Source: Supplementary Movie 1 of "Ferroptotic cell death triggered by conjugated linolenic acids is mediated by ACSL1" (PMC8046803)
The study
The authors work with cultured human triple-negative breast cancer cell lines and test how they respond to conjugated linolenic fatty acids, among them α-eleostearic acid (αESA), an 18-carbon plant fatty acid with three conjugated double bonds. They compare these responses with those to compounds whose action is already known.

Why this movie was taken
It shows living BT-549 cells after 25 µM αESA was added at time 0. Two companion movies show the same cell line given ML162 (a GPX4 inhibitor) or staurosporine, as references. This is transmitted-light phase contrast in grey, with no fluorescent marker, taken with a 10x objective on an inverted microscope. Cells were seeded a day earlier and kept at 37 °C under mineral oil. Single panel; one image every 10 min for 24 h (145 frames); the printed clock is hours:minutes, from 00:00 to 24:00. No scale bar is given.

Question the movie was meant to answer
How do the appearance and behaviour of individual BT-549 cells change, if at all, during 24 h with αESA, when, and with what morphology?

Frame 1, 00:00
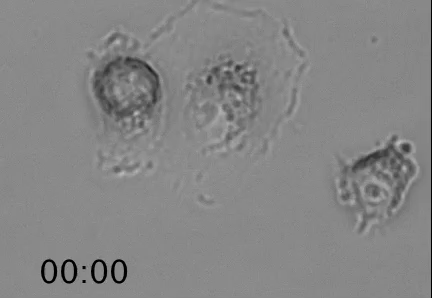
These are three living BT-549 cells, a mesenchymal-like triple-negative breast cancer line, at the moment αESA is added, so they give the untreated baseline. Such cells normally spread on integrin adhesions, push out actin-driven lamellae and crawl, while ion pumps and an intact plasma membrane hold their volume steady. Cells usually take up added fatty acids and either store them in lipid droplets or build them into membrane phospholipids. Conjugated double bonds oxidise readily, and GPX4 normally reduces lipid hydroperoxides before they damage membranes. The experiment asks whether the cells tolerate this load and, if not, whether they swell and rupture, as GPX4-inhibited cells often do, or shrink, bleb and fragment, as in staurosporine-induced apoptosis.

The cells start in different states. The central cell is well attached: it holds a broad, very thin lamella with a ruffled rim, and its granular organelles, probably vesicles, lipid droplets and mitochondria, crowd beside a pale nucleus. Its neighbour has a rounded, thick body with flatter material still on the substrate, so it may be entering division, weakly spread or already stressed; one frame cannot decide. The separate third cell is compact and angular, with short protrusions, a distinct nucleus with a probable nucleolus, and a small round body at its edge.

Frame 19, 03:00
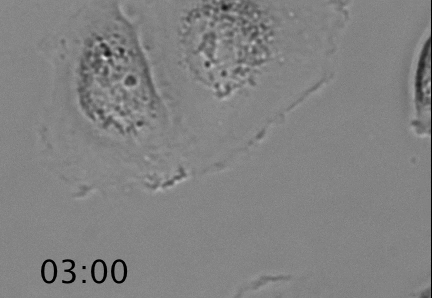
Three hours into αESA, the two neighbouring cells still control their volume, adhesion and actin machinery. The rounded cell flattened within the first 30 min and stayed a single cell, so the earlier suggestion that it was entering division is not supported; reattachment or recovery from transient rounding is more likely. It has since built a broad, thin lamella, probably by Arp2/3-driven actin assembly on new integrin adhesions. Its nucleus, with a prominent probable nucleolus, now lies among scattered granules.

The pair first pressed together along a straight border, which became fainter as their sheets spread and probably overlapped. The central cell keeps a wide lamella, and a few round bodies, either lipid droplets or endocytic vesicles, drifted through its cytoplasm; they cannot be taken as stored αESA.

The separate cell rounded by 00:30 and then left the field, so its fate is unknown, and the thick cell now at that edge may be another. Neither cell of the pair shows sustained swelling, blebbing or shrinkage, so any lipid peroxidation has not yet visibly breached their membranes.

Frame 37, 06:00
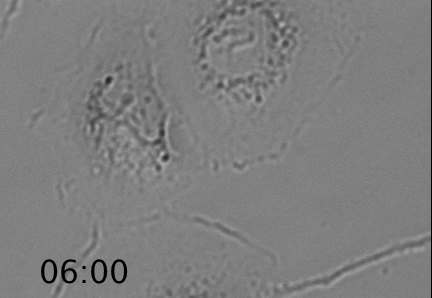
Six hours into αESA, these BT-549 cells still spread, ruffle and crawl, so actin assembly, adhesion and volume control are working. The left cell of the pair pushed its lamella outward, folded the rim into thick ruffles by 05:00, then flattened again. Small round bodies appeared behind this rim at 05:00 to 05:30, possibly macropinosomes formed as ruffles closed over medium.

A newcomer advanced its lamella from below and reached the left cell by 06:00. The left cell's facing margin is now fainter and farther back, which suggests contact inhibition of locomotion, although overlapping sheets could hide it.

The central cell's granules now form a clearer, coarser ring around a nucleus with elongated probable nucleoli. Lipid droplet loading could contribute, but so could flattening or focus.

Another cell came into view at the field's edge at 04:30, already thick behind a ruffled front. It drew into a sphere by 04:50 while a few round blebs came and went, was smooth by 05:20, and had largely left view by 05:30. Blebs that retract show a contractile cortex and need not mean apoptosis, so mitosis, detachment and injury remain possible. Neither cell of the pair shows sustained swelling or blebbing.

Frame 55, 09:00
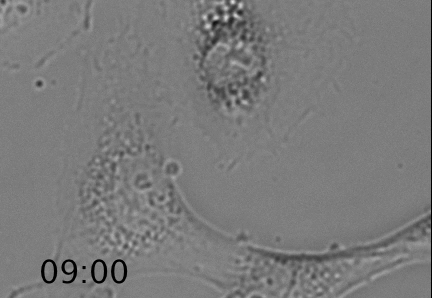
Nine hours into αESA, the cells still crawl and keep tension on their adhesions, but the central cell may be starting to change. The left cell moved away from it, toward the newcomer, so my earlier suggestion that contact made the left cell retreat from the newcomer is weakened. Its free side straightened by 06:30 and later joined a smooth concave arc running to the lower cell. Such arcs usually mark actomyosin bundles pulling between adhesions, with little protrusion along that edge.

The central cell's granules packed tightly around a narrower nucleus, most clearly between 08:30 and 09:00, with coarse, refractile bodies piled at one side. Lipid droplets, vacuoles or clustered organelles could produce this, as could a contracting, thickening cell centre. Its thin lamella persists, so it has not collapsed.

A round body sits on the left cell's margin at 09:00, with smaller ones along the arc. They could be isolated blebs or attached debris; neither ballooning nor widespread blebbing is visible.

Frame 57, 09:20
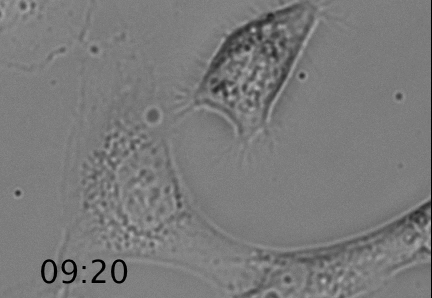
The central cell has abruptly pulled in its broad lamella, the first large change in cell shape since it spread. At 09:10 its body was more compact, with fine streaks radiating through the surrounding thin sheet. By 09:20 it is thick and angular, with bowed edges slung between remaining attachment points and retraction fibres left where the sheet had been. This probably reflects actomyosin contraction together with adhesion release, so the granule packing at 09:00 may have been an early stage.

The nucleus and its probable nucleoli are no longer distinct. Mitotic entry would explain both this and the retraction, but so would injury from αESA, with thickening and crowded granules hiding the nucleus. The cell still lacks balloons or blebs, so lysis or apoptosis cannot be called.

Its left neighbour stays spread, so this is not a synchronous response. The round body slid away from that neighbour's margin and the smaller ones left the arc, which favours loose debris over blebs.

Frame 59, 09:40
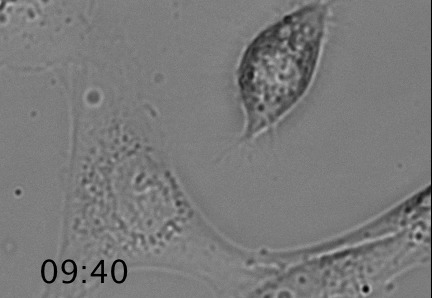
The central cell is still giving up adhesions one by one, and its contractile cortex is pulling the body into the space between those that remain. At 09:30 its left corner still hung on by a tuft of retraction fibres. By 09:40 that corner has let go, and the flank it held under tension has recoiled into a convex bulge. The cell is now a thick spindle anchored mainly at its two ends. Its smooth outline, without blebs or a swollen, clearing cytoplasm, suggests that the membrane is still intact.

Dark granules now line the periphery around a paler, mottled centre, and a few pale, round bodies, possibly vacuoles, sit toward the upper end. No nuclear edge or condensed chromosomes can be made out, so mitotic rounding and αESA injury both remain possible; rounding into a sphere and dividing would favour mitosis.

The left neighbour stays spread with a visible nucleus, so the contraction is still limited to one cell.

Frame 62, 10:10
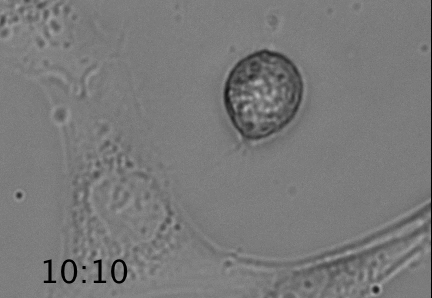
The central cell has released its two end anchors in sequence and rounded almost into a sphere, about an hour after its sheet began to retract. The upper end let go first, leaving a blunt dome by 10:00 while the lower tail still held. That tail then shortened quickly, and by 10:10 only a small point with a few retraction fibres remains. Cortical actomyosin tension, no longer balanced by adhesions, probably drives this. The smaller footprint fits a body growing taller, so it does not show that volume was lost.

The rounding strengthens the mitotic possibility, but GPX4-inhibited cells can also round before they rupture. I see no metaphase plate within the fine, mottled granules, although they could hide one. The smooth outline, without blebs or a clearing cytoplasm, still suggests an intact membrane.

The left neighbour stays flat, with a clearer oval nucleus and probable nucleoli. The cell above it forms curved folds, probably ruffles, at their shared border, so motility continues there.

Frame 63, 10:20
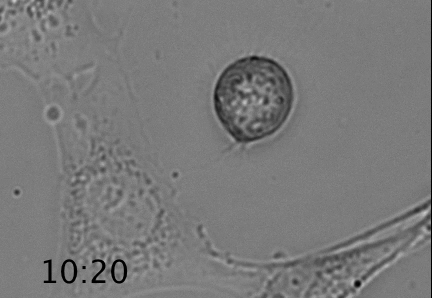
The central cell has stopped contracting and holds a rounded, weakly anchored shape, which suggests that cortical tension and internal pressure are near balance. Its outline is slightly rounder but about the same size, so there is no measurable swelling. The lower point still grips through retraction fibres, and faint hair-like fibres also radiate from the upper edge, so it remains tethered.

Its organelles are still shifting: the mottled granules gather toward the middle, leaving a smoother rim on one side. Mitotic cells can also exclude granules from parts of the cytoplasm, but I see no metaphase plate, so arrest, injury and early mitosis all remain possible. The sharp, unblebbed edge still argues against rupture.

The left neighbour stays flat. Where the tense arc met its margin, the edge is now beaded and more sharply curved, probably from local ruffling or partial release of tension. Folds at its border with the upper cell have also been remodelled, so actin turnover continues in the spread cells.

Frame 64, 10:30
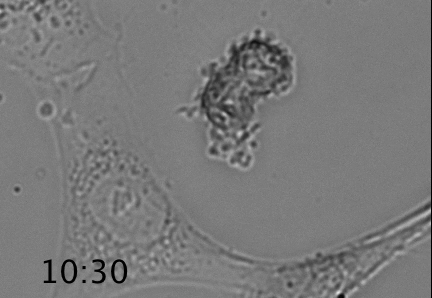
The central cell's smooth, rounded cortex has given way within ten minutes to vigorous surface blebbing and a deep change of shape. The body now has two lobes of roughly similar size joined at an indented waist, with small knobs over much of the outer margin and a cluster of vesicle-like blebs at the lower end. Blebs usually form where pressure driven by actomyosin pushes membrane off a weakened cortex, so the near-balance I suggested at 10:20 was brief.

Cytokinesis could explain this: a furrow pinching the cell, with blebs at the poles venting pressure. Apoptosis-like fragmentation fits too, and the knobs along the flanks and the irregular lower cluster lean that way. I see no separated chromosomes or daughter nuclei, so respreading or breakup must decide. The body stays dark and granular rather than ballooning and clearing, so this is not typical lytic swelling.

The left neighbour stays spread with a clear nucleus and nucleoli; its beaded margin has smoothed into a continuous tense arc, consistent with transient ruffling earlier.

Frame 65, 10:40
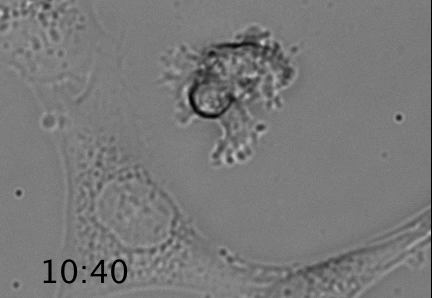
The central cell's body is reorganising while its thin, knobby margins take hold around it, which moves the reading a little toward respreading after division. The two even lobes have become a flatter, irregular mass beside a compact, smooth-edged dome with granules inside. Fans of faint, finger-like processes now reach out on the left, and more knobs extend on the right. The lower cluster's tips have stayed in place while the body drew back, exposing a flat stalk, so that part probably still grips the substrate.

Daughter cells often bleb and then spread ragged lamellae like this, but I see no complete boundary between two cells and no daughter nuclei. The dome could instead be a large bleb or fragment of a dying cell, although its granular contents argue against a clear lytic balloon. Sustained flattening would favour division.

The left neighbour stays spread with an intact-looking nucleus, while the folds at its upper border have flattened, so ruffling continues.

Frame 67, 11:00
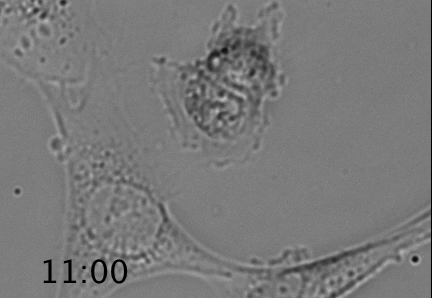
The central cell is respreading, probably as two daughters. This makes cytokinesis the best explanation for the rounding, the two-lobed shape and the blebbing, and my lean toward apoptotic fragmentation at 10:30 now looks wrong. The dome sank into a flatter, granular body by 10:50. By 11:00 two rounded granular masses lie on either side of a straight seam, probably the daughters' shared border, each with its own thin, ruffle-edged sheets reaching outward. As mitotic contractility falls, cells usually rebuild adhesions and push out actin-driven lamellae, which would explain the loss of most surface knobs.

Pale areas with dark curved bodies, clearest in the lower mass, may be reforming nuclei, but no midbody is visible, and a fold in one cell could mimic the seam. A small refractile ring beside it may be a vacuole or residual bleb.

The left neighbour's link to the lower cell has narrowed between two tense, concave edges, while small ruffles or blebs line the lower cell's arc. Neither cell shows lysis.

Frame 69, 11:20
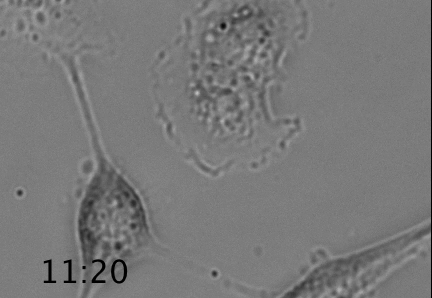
The left neighbour is now contracting as the central cell did two hours earlier, pulling a broad sheet into a compact body within 20 minutes. By 11:10 its flanks had bowed inward and its nucleus was becoming harder to outline; by 11:20 it is a thick spindle with dark granules, held by a taut strand to the upper cell's margin. Its bridge to the lower cell has thinned to a faint thread, probably as actomyosin tension overcame adhesion there. The lower cell also looks thicker near the lost bridge, so a shared release of tension may contribute. Mitotic entry and αESA injury are both possible; neither cell shows blebbing, swelling or rupture.

The central cell's material keeps flattening behind broad, ruffled lamellae, so actin assembly and adhesion have recovered. The seam is no longer distinct, which leaves the two-daughter reading unproven: overlapping daughters could hide it, but a single cell with a transient fold remains possible. A pale round area in the lower mass may be a nucleus.

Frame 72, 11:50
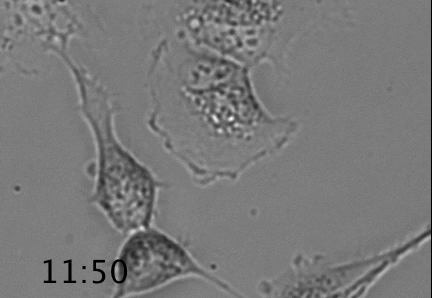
The left neighbour has almost certainly divided, so its contraction was mitotic rounding rather than αESA injury. Its body became a smooth dome by 11:40, its strand to the upper cell thinning to a beaded thread; by 11:50 two granular bodies meet at a narrow, bright junction. An actomyosin ring probably closed the furrow within ten minutes, though abscission cannot be seen. The upper daughter already extends cytoplasm along the old strand, and in other cells retraction fibres guide respreading in this way.

The central cell's division is now well supported too: a sharp border returned by 11:40 and persists, with probable nucleoli on both sides by 11:50, so the 11:20 seam was probably hidden by overlap. Refractile bodies, possibly lipid droplets, crowd beside the lower daughter's probable nucleus.

The lower cell has thinned again, with small knobs at its margin. These cells therefore still divide and respread nearly 12 hours into αESA, which does not rule out later death.

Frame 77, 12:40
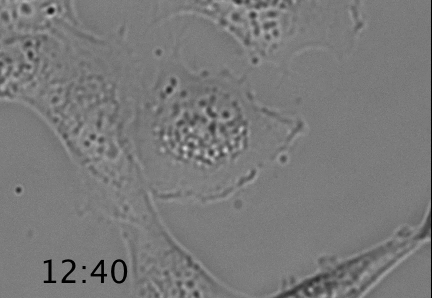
Both sibling pairs are in G1-like recovery, rebuilding adhesions and flattening, so αESA has not blocked exit from mitosis in these cells. The left neighbour's daughters lost their bright junction and thick, dark bodies by 12:10. Distinct dark spots, probably reassembled nucleoli, emerged in the upper daughter from 12:20, and its sheet had broadened by 12:40. The two still touch or overlap through a narrow neck, so abscission remains unproven.

The central cell's daughters pulled apart, opening a gap between their bodies by 12:10, which confirms they are separate cells. From 12:20 the lower daughter gathered its organelles into a rounder, coarser cluster of refractile bodies, now hiding its probable nucleoli. Lipid droplets filled with fatty acid would fit, but vacuoles or altered focus remain possible. Its ruffled lamella persists, arguing against cell-wide collapse.

The lower cell thickened into a dark, taut spindle by 12:30, with small marginal knobs. Contraction during migration, mitotic entry and injury could all explain this; I see no ballooning or rupture.

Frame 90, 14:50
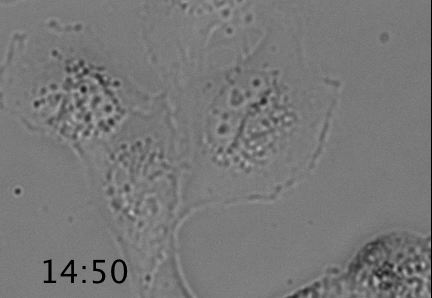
The daughter cells are in interphase-like migration, with actin-driven protrusion and adhesion working nearly 15 hours into αESA. The central cell's lower daughter has spread its organelles out: from 13:40 nucleolus-like spots reappeared, and by 14:50 a pale nucleus with several probable nucleoli lies beside a looser granule cluster. The crowding noted at 12:40 was therefore reversible and not an early collapse. Its ruffled lamella rounded out from a pointed front into a broad fan.

The left neighbour's upper daughter moved down, while a bright border from 13:20 to 14:10 set it apart from its sibling, which supports completed division. The upper cell crawled in behind it; coarse, dark bodies, possibly lipid droplets, crowd its centre, though changing focus alters their contrast.

A thick, granular dome now sits beside the lower spindle. It slid in along the spindle from the field's edge between 12:50 and 14:10, so the visible part of the spindle did not round up. The dome is either another cell or the spindle cell's own body, drawn along its process. It then stopped, and its smooth edge has persisted for 40 min without division or rupture, so mitosis and injury remain open.

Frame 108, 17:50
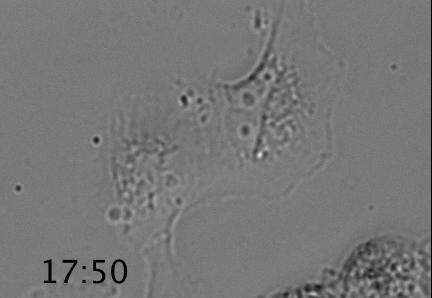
The spread daughters are still migrating and remodelling adhesions nearly 18 hours into αESA, while the thick dome by the lower edge looks increasingly abnormal. The upper cell, with its coarse granules, crawled out of view from 15:50, drawing its link to the left neighbour's upper daughter into a thin strand that was gone by 17:50. That daughter pushed a lamella into the freed space by 16:50; the faint ribs there at 17:50 may be actin bundles or retraction fibres. A gap between it and the central cell's lower daughter at 15:50 was covered by 16:20, probably by renewed protrusion.

The central daughter keeps two clear probable nucleoli, and its upper margin is now a taut, concave arc, suggesting actomyosin tension. A pale round body at the left daughter's edge has persisted since 15:20, perhaps a vacuole or isolated bleb.

The dome has stayed thick for over 3.5 hours, whereas the two earlier cells went from first retraction to cleavage in about 80 and 40 min, so normal mitosis is now unlikely. Since about 14:50 its granules have also held almost fixed positions, while granules in the spread daughters, and in the central cell when it was round for mitosis, reshuffled within 10 min. This loss of cytoplasmic movement favours a dead, unfragmented cell over mitotic arrest, although a living cell with a stiffened interior is not excluded.

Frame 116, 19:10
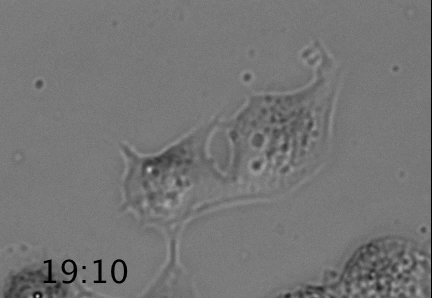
Both spread daughters are now contracting, giving up thin lamellae they had held for hours. The left daughter began first: from 18:30 its upper edge bowed inward, and by 19:10 it is a thick, dark body strung between spiky corners. The central daughter followed mainly after 19:00, when its long upper arm recoiled to a short tip and its ruffled outer rim became a smooth, taut margin. Actomyosin tension is probably outpacing adhesion. The same pull would explain the border opening from a short slit at 18:40 into a lens-shaped gap, and the lower link narrowing to a taut strand.

A second mitosis is unlikely about eight hours after division, and the central daughter keeps both probable nucleoli. Near-simultaneous contraction suggests a shared cause, either late αESA injury or mechanical coupling. Neither cell balloons or blebs, and the central daughter's granules still reshuffle between images, so death cannot be called.

The dome has barely changed in five hours and its granules stay fixed. Another thick, granular cell entered at the lower left edge from about 18:10 with an actively ruffling rim. Its margin appears to run as one continuous arc into the sheet at the foot of the left daughter's strand, so these cells may be tethered too.

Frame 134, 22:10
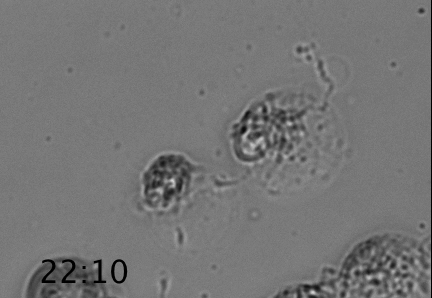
Both daughters have died by a lytic route, so their contraction at 19:10 was the start of terminal collapse. By 19:40 they had rounded into smooth bodies joined by a taut strand, the central daughter still showing a probable nucleolus. Its granules, which reshuffled freely until 19:20, were already sluggish from 19:30, unlike its mother's during mitotic rounding, so cytoplasmic movement was failing before ballooning. By 20:10 each had pushed out a pale, nearly clear balloon beside its granular core, and a small bubble later formed along the central daughter's retracted arm. Membrane damage that lets ions and water in would explain this swelling, and the balloons' fading after 20:40 suggests soluble cytoplasm leaked away. The cores then condensed, around a compact probable nucleus in the central daughter, while the strands broke into remnants.

Neither daughter shows apoptotic blebbing or breakup, so a ferroptosis-like death from peroxidised lipid fits better: in other GPX4-inhibited breast cancer cells, rounding and one swelling bleb precede breakdown [PMC8167089]. Shape alone cannot exclude other necrosis. Near-synchronous lysis has at least two explanations: late αESA injury reaching both cells, or spread between them, since ferroptosis can pass across touching membranes in other cultures [PMC11947162].

A dark, round cell has risen at the lower left edge since 21:30 and is still intact. The dome's granules are as fixed as those of the corpses, so it is probably dead.

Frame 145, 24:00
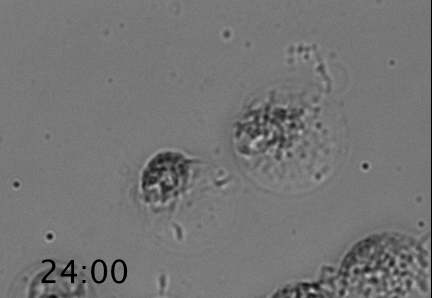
Both daughters are now corpses undergoing passive decay, with no recovery of adhesion or movement. The central daughter's balloon has settled into a thin, nearly circular shell around its core, so a membrane remnant persists after the cytoplasm lost contrast. Its probable nucleus lost its crisp edge from about 23:00 and the granules look looser, probably through nuclear and organelle breakdown, although focus may contribute. The left daughter keeps a compact core beside a faint ghost balloon, and neither corpse splits into apoptotic bodies.

A third cell, at the lower left edge, probably lysed too: its dark, rounded body paled between 22:20 and 22:30, when a clear shell already surrounded its granular remains. If it is the ruffling cell seen there until 20:00, it was probably tethered to the left daughter's strand until about 19:30. Its death, some two hours after the pair's, therefore fits either late αESA injury or damage passed along contacts. A ferroptosis-like mechanism fits, but only rescue by a lipid-peroxidation inhibitor or similar tests could establish it.

The thick dome has kept its shape for nearly ten hours, and its granules lie as still as those of the corpses. It is probably dead, but without a clear balloon the route by which it died remains unresolved.

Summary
BT-549 cells crawl by pushing out actin-driven lamellae on new adhesions, while their plasma membrane and ion pumps hold volume steady. For about 19 h in αESA, the two cells followed here and their daughters kept these functions. The central cell retracted at 09:20, rounded by 10:10 and blebbed at 10:30, and its daughters were respreading by 11:00. Its left neighbour contracted at 11:20 and divided by 11:50. These early contractions and blebs therefore belonged to mitosis, and the daughters flattened and migrated again (14:50).

The late contraction ended differently. From 18:30 to 19:10, one daughter from each division lost its lamella, and both were round by 19:40. The central daughter's granules, which kept reshuffling during its mother's mitotic rounding, slowed from 19:30. By 20:10 each daughter had swollen into a pale balloon beside a granular core, probably as damaged membranes let in ions and water. The balloons faded after 20:40 and the cores condensed. A third cell probably lysed by 22:30. At 24:00 the corpses persist as cores in faint shells, with no recovery. αESA uptake and lipid peroxidation were not visible.

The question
The movie answers partly. Its morphology is clear: after a long normal-looking phase, including two divisions, cells contract (18:30–19:10), round (19:40), balloon once (20:10) and remain as ghosts (24:00). Widespread blebbing (10:30–10:40) accompanied division, apart from a few passing blebs on an edge cell (04:40–05:10), and the dying daughters did not fragment. In the companion movies, ML162-treated cells followed the same sequence far sooner: round with brief blebs by about 02:00, swollen by 04:30, cores in clear shells by 06:30. Staurosporine-treated cells tore loose, leaving beaded remnants, stayed compact and round for hours, and then crumbled. Some also bulged on one side late, so a balloon alone is not diagnostic; the short step from rounding to ballooning is the better match to ML162. Shape still cannot establish ferroptosis. Without a vehicle control among these movies, the death cannot be firmly assigned to αESA either, although in HT1080 cells ferrostatin-1 fully rescued αESA-induced death [PMC11624192]. Few cells were followed and several left the field. The thick lower dome slid in from the edge, stopped by 14:10, and its granules were almost motionless from about 14:50; it is probably dead, by an unresolved route.

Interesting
Two touching daughters from different mothers contracted and ballooned almost together. Damage may have spread between them, as ferroptosis can across touching membranes [PMC11947162], or both may have reached a shared exposure limit. The third lysis does not decide, because that cell was probably tethered to the left daughter earlier. Confidence is low. Time-resolved oxidised-lipid and membrane-permeability dyes in sparse and touching cells, with ferrostatin-1, would test this.

Adhesion loss preceded ballooning by about an hour, and slowing of the central daughter's granules fell between them. I am confident of the order, less so of its cause: early membrane damage could raise calcium and activate myosin, or adhesions could fail first. In RSL3-treated fibroblasts, lipid oxidation precedes rounding and calcium rises before the membrane breaks [PMC8167089]. Calcium and ATP imaging alongside a permeability dye, with and without ROCK inhibition, could separate these.

Coarse refractile bodies crowded beside the central daughter's nucleus at 12:20–12:40, then dispersed by 14:50, well before death. They could be lipid droplets or ordinary organelle repositioning after mitosis; confidence is low. If they are droplets, their role is open: blocking DGAT worsened lipid peroxidation from another polyunsaturated fatty acid in MDA-MB-231 cells [PMC13440611], yet partly protected MDA-MB-468 cells from αESA [PMC11624192]. A neutral-lipid dye, vehicle controls and DGAT inhibition would show whether storage occurs and whether it delays or promotes death.

